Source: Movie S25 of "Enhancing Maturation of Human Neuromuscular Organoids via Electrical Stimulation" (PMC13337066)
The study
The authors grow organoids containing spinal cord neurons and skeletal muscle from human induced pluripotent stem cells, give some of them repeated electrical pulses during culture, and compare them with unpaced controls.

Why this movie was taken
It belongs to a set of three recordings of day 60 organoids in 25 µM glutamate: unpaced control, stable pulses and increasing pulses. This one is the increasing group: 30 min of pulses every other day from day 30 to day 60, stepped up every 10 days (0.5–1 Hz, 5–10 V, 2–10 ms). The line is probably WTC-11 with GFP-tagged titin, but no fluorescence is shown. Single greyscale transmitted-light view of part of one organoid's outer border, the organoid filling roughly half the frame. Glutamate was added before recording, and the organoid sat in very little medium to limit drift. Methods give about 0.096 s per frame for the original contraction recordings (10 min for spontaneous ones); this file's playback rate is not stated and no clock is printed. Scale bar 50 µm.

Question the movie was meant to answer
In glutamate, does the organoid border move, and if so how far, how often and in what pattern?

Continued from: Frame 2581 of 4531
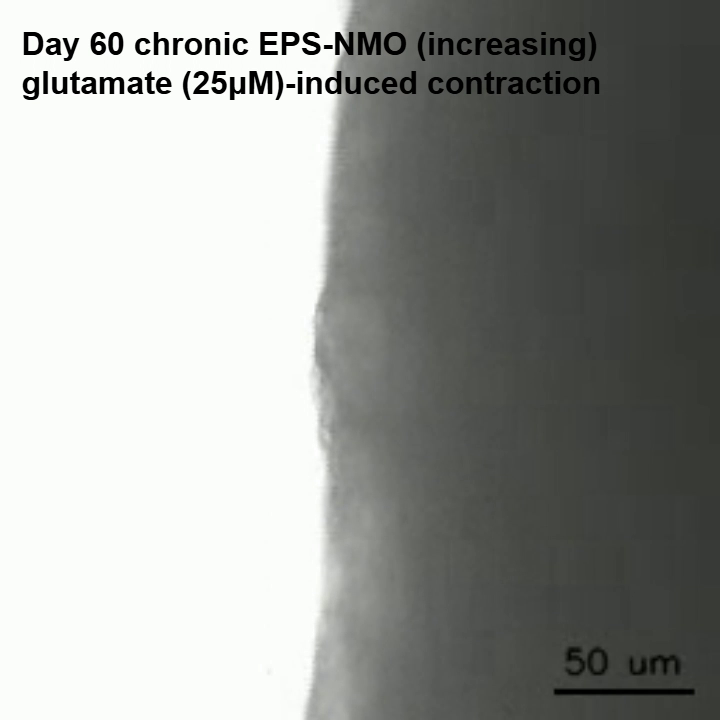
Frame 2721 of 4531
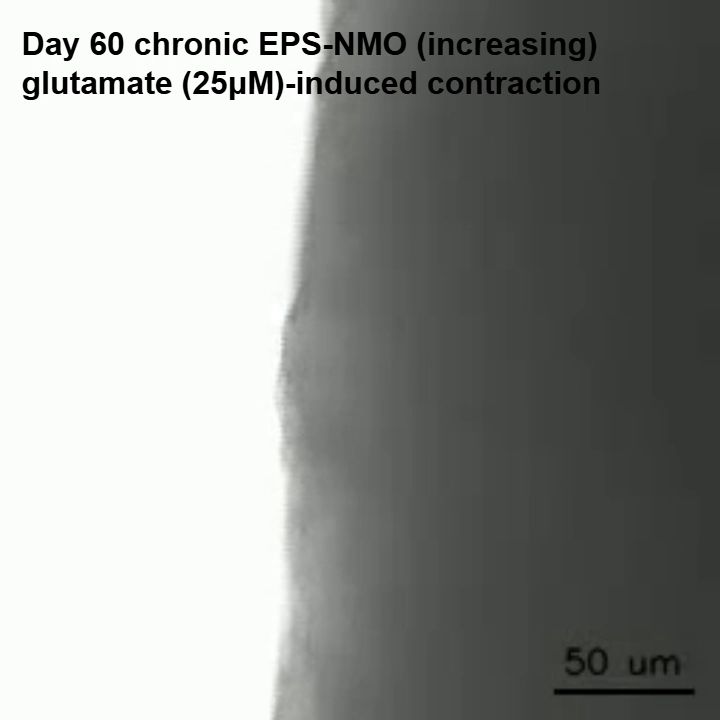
The muscle keeps relaxing after its third large episode, but it probably tugs weakly once more at the start. Within the first second at the original frame rate, the upper end of the border is drawn in about 3–5 µm and the knobs about 2–3 µm, while the lower end hardly moves. It lets go within another second. Fibres toward the upper end, recruited late in the large pull, may be firing one last time, although a brief tilt could also do this.

Over roughly 13 s the knobs and the lower end then move out about 12 µm, and the upper end somewhat less. The margin is now close to its resting position, so most of the shortening has reversed. The puckered surface smooths as the compressed tissue re-extends, and the knobs slip about 4 µm along the border.

The recovery is not a simple decay. The tissue moves out for about 7 s, nearly stalls for some 4 s, then advances about 3 µm more. Viscoelastic recoil alone should only slow down. The small tug makes brief residual contraction the more likely reason for some of this unevenness, but the organoid may also have stuck and slipped in its thin medium.

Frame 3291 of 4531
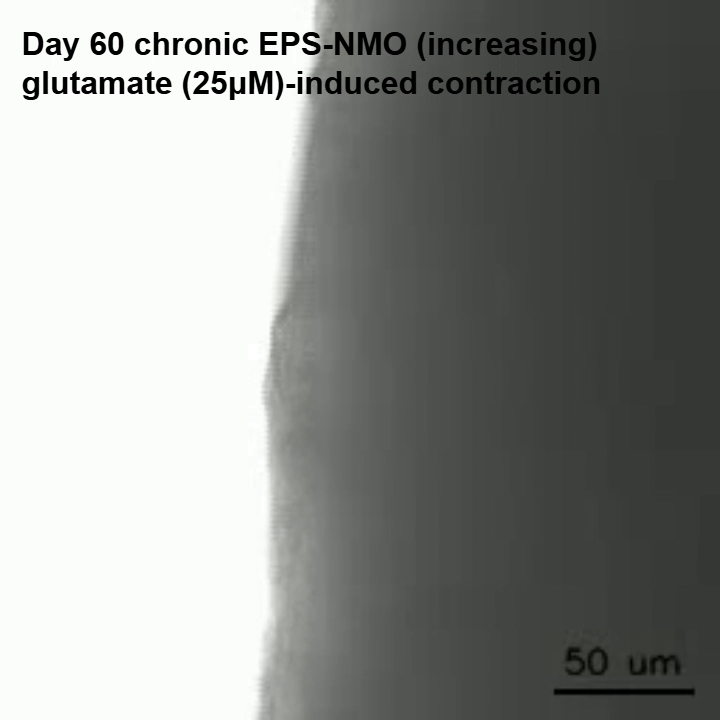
The muscle seems to be back at rest after its third large episode, with the tissue creeping through the last of its recoil and no new pull down to about a micrometre. The knobs move out about 5 µm over roughly 55 s at the original frame rate, about half of it in the first 9 s and the rest in slow, slightly uneven steps. The border below regains about 6 µm but the upper end only 2–3 µm, and the puckered surface smooths into a nearly straight margin, so the compressed stretch still recovers most.

This is the third such slow tail, which makes passive re-extension of matrix and detached fibres a better explanation than continuing motor drive. The margin probably ends slightly beyond its earlier rest, so some settling or tilt is likely mixed in.

The motor circuit appears quiet for about a minute, as in the previous gap, consistent with intermittent bursts.

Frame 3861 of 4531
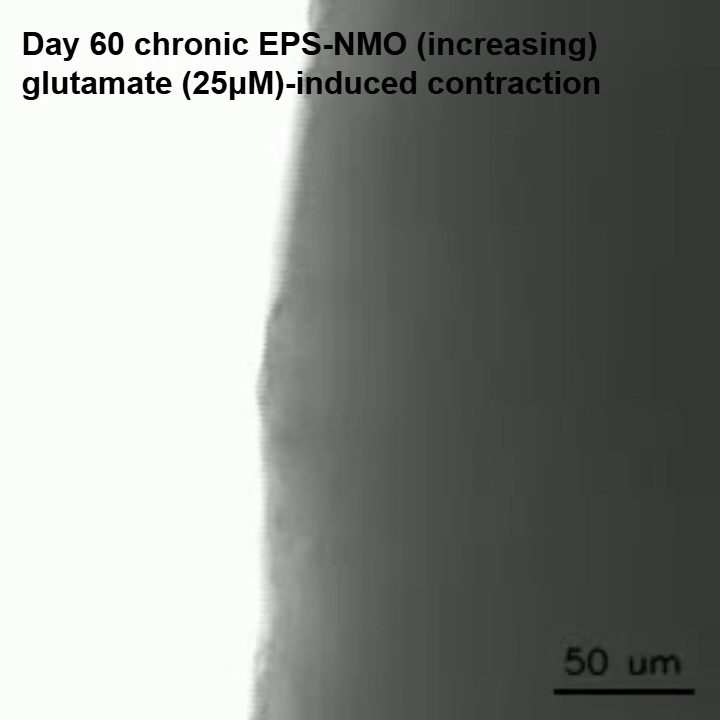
The muscle makes no large pull, but fibres near the lower end of the border probably twitch weakly and repeatedly in the middle of this rest. From about 18 s into the interval, at the original frame rate, the lower end starts to jerk in by 1–2 µm and return, at least seven times over some 16 s, and then stops. The movement fades toward the knobs and is absent at the upper end, so it is not the whole organoid shaking. This is where the early isolated twitches occurred, so the same small fibre group may be active again without recruiting the rest. Repeated weak motor neuron firing would do this; fibres twitching on their own remain possible.

Otherwise what remains looks more like the whole organoid settling than recoil. The knobs move outward only about 2–3 µm over roughly 55 s, and both ends of the border move about as far. The earlier tails slowed down and recovered most where the tissue had been compressed, so local viscoelastic recoil is probably nearly finished here.

The time since the last large contraction now exceeds 2 min. If glutamate is still present, its mere presence does not keep the muscle continuously contracted. Adaptation or inhibition in the spinal circuit could hold back full recruitment while local activity persists.

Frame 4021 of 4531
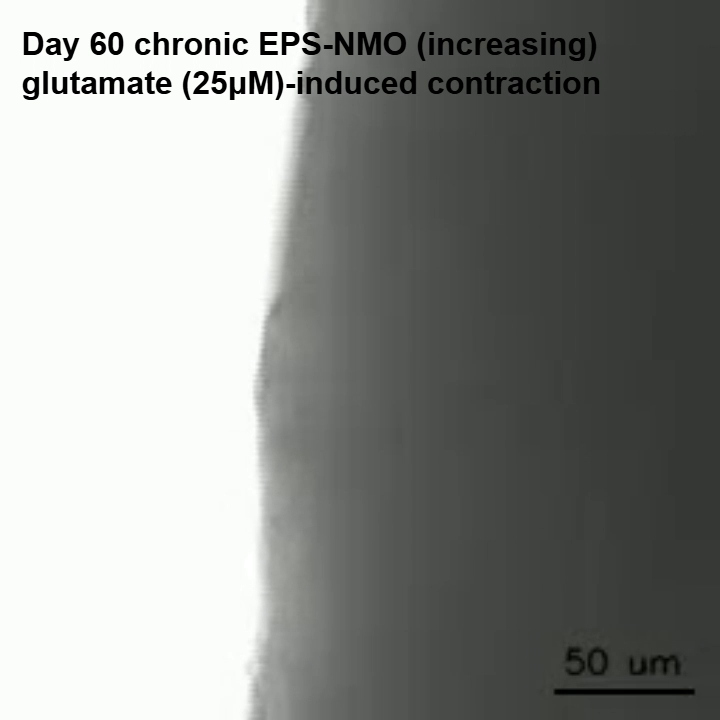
The muscle is quiet, and the organoid barely moves. At the original frame rate, the whole visible margin creeps outward by only about 1 µm over roughly 15 s, similar to the pace in my last note, and the border keeps its shape. The weak twitches near the lower end have not resumed. With no dent refilling, this is more likely residual settling than recoil or fibre activity.

No large contraction has come for about 2 min 20 s, the longest such gap so far. Each earlier large pull left the margin displaced for at least several seconds, so a comparable one would have shown. The motor circuit, the muscle or both are therefore probably between bursts, but a resting border cannot tell whether the neurons are silent or are firing too weakly to recruit enough fibres.

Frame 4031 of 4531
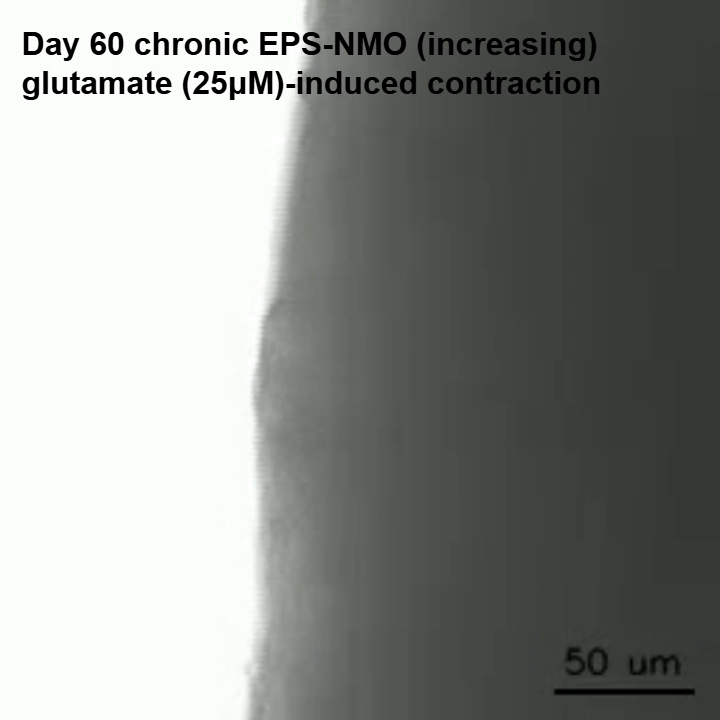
The muscle under this border shows no inward pull, but the surface may have been nudged slightly outward. Over roughly 1 s at the original frame rate, the margin below the knobs moves out about 1 µm, most of it partway through the interval, and then stays there. The knobs themselves shift only about half as far. That is roughly as much movement as in the previous 15 s, so it is faster than the settling creep, though small enough to be near the limit of what this blurred edge can resolve.

If real, the shift has the wrong direction for fibres shortening just beneath this surface. A weak contraction elsewhere could push this side out, or the organoid could be slipping a little in its thin medium, as it may have done after the third large episode. With no dent or puckering, nothing yet shows that the long rest has ended.

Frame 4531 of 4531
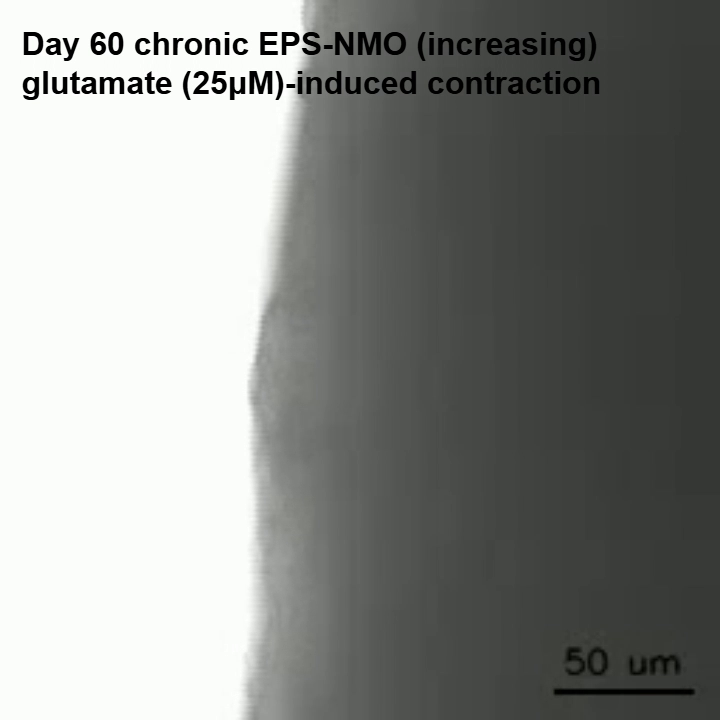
The muscle makes no further large pull, but fibres near the lower end of the border probably twitch weakly again before the movie ends. About 16 s into the interval, at the original frame rate, the lower end begins to jerk in by 1–2 µm and return, at least four times over some 9 s, while the knobs and upper end hardly move. Then the border is still, and the organoid only settles outward by about a micrometre more. The small outward nudge in my last note was not followed by a large contraction, so it was probably slip or measurement noise.

Over 3 min pass without a large contraction, following three of them in the first part of the recording. They pulled the knobs in roughly 20, 50 and 35 µm, in steps with slow recoil, and the gaps lengthened from about 40 s to nearly 2 min. The last gap is not silence: the lower-end fibres twitch in two clusters without spreading. Synaptic depression, receptor desensitisation or muscle fatigue could keep local activity from recruiting the rest, but irregular spontaneous bursts fit too. The border shows strong, intermittent contraction with weaker local twitching between; a neuronal trigger would need receptor blockade to prove.

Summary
In this organoid, glutamate is expected to excite spinal neurons, whose motor neurons release acetylcholine onto skeletal muscle. Fibres shortening inside then drag the surface inward, so the border reports the pull. Times assume 0.096 s per frame.

For about 82 s the organoid crept outward, with two weak, brief inward movements of 2–4 µm, at about 12 s (lower border) and 63 s (whole border). The muscle then contracted strongly three times. The first (about 82–88 s) drew the first knob in about 20 µm in two steps. The second (from about 124 s) began with a weak twitch and an 8 µm pull at the lower border, then grew to about 50 µm within half a second. The third (from about 242 s) pulled in two steps, about 35 µm at the knobs and just over 40 µm below them. Each dented the surface below the knobs, then relaxed over seconds, partly in steps, followed by a slower tail that probably reflects viscoelastic re-extension. From about 249 s to the end at 435 s no large pull came, but the lower border twitched by 1–2 µm in two clusters, near 334–350 s and 402–412 s.

The border ended nearly 50 µm outside its starting position, so settling, rolling or release of earlier tone accompanied the contractions.

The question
The border does move in glutamate. Three large contractions in about 7 min drew the first knob in roughly 20, 50 and 35 µm (frames 851–921, 1291–1401 and 2521–2571). The pattern is irregular: stepwise pulls, slow recoil, and gaps of about 40 s, then nearly 2 min, then more than 3 min. Between them, weaker twitches of about 1–4 µm occurred, mostly confined to the lower border.

In the companion recordings, the unpaced organoid pulls in about 14 µm twice, nearly 5 min apart, and the stable-paced one about 50–60 µm four times at nearly even intervals of about 105–110 s. A spontaneous recording from the increasing group, without glutamate, shows nothing above roughly 7 µm. This fits stronger contraction with pacing and with glutamate, but each is one representative organoid.

Counts of twitches briefer than a second are minimums. The frame interval is uncertain: the spontaneous file has the same frame count, and if it spans the stated 10 min at this file's rate, all times here would be about 1.4 times longer. Drift or tilt blurs the amplitudes. Without a pre-glutamate baseline or receptor blockade of this organoid, the movie does not show that glutamate triggered the pulls. In another human motor neuron–muscle co-culture, glutamate-evoked contraction was abolished by curare or botulinum toxin, and glutamate was reported not to stimulate the fibres directly (PMC6516829).

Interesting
The lower border twitched alone several times, and the second and third large episodes began there before the knobs and upper end were drawn in fully. One excitable fibre group, or the motor pool reaching it, may lead, and sometimes recruit the rest. The stable-paced organoid also shows a pull of about 8 µm some 7–13 s before two of its large ones. I am fairly sure of the sequence, less of its cause. Calcium imaging of neurons and fibres together, with and without curare, would test it.

Recovery had a fast phase of seconds and a tail of tens of seconds, greatest where the surface had dented. The tail suggests passive tissue mechanics. The fast phase has pauses and at least one small tug after the third episode, so some motor drive may linger there. Comparing recoil with calcium decay, and with release after a passive indentation, would separate these.

The gaps between large pulls lengthened while glutamate was presumably still present, yet weak local twitching continued. Receptor desensitisation, synaptic depression or fatigue could block spread rather than start, but with three episodes chance is equally plausible. Longer recordings, fresh glutamate, cyclothiazide (which limits AMPA receptor desensitisation) and direct muscle stimulation during a rest would help.

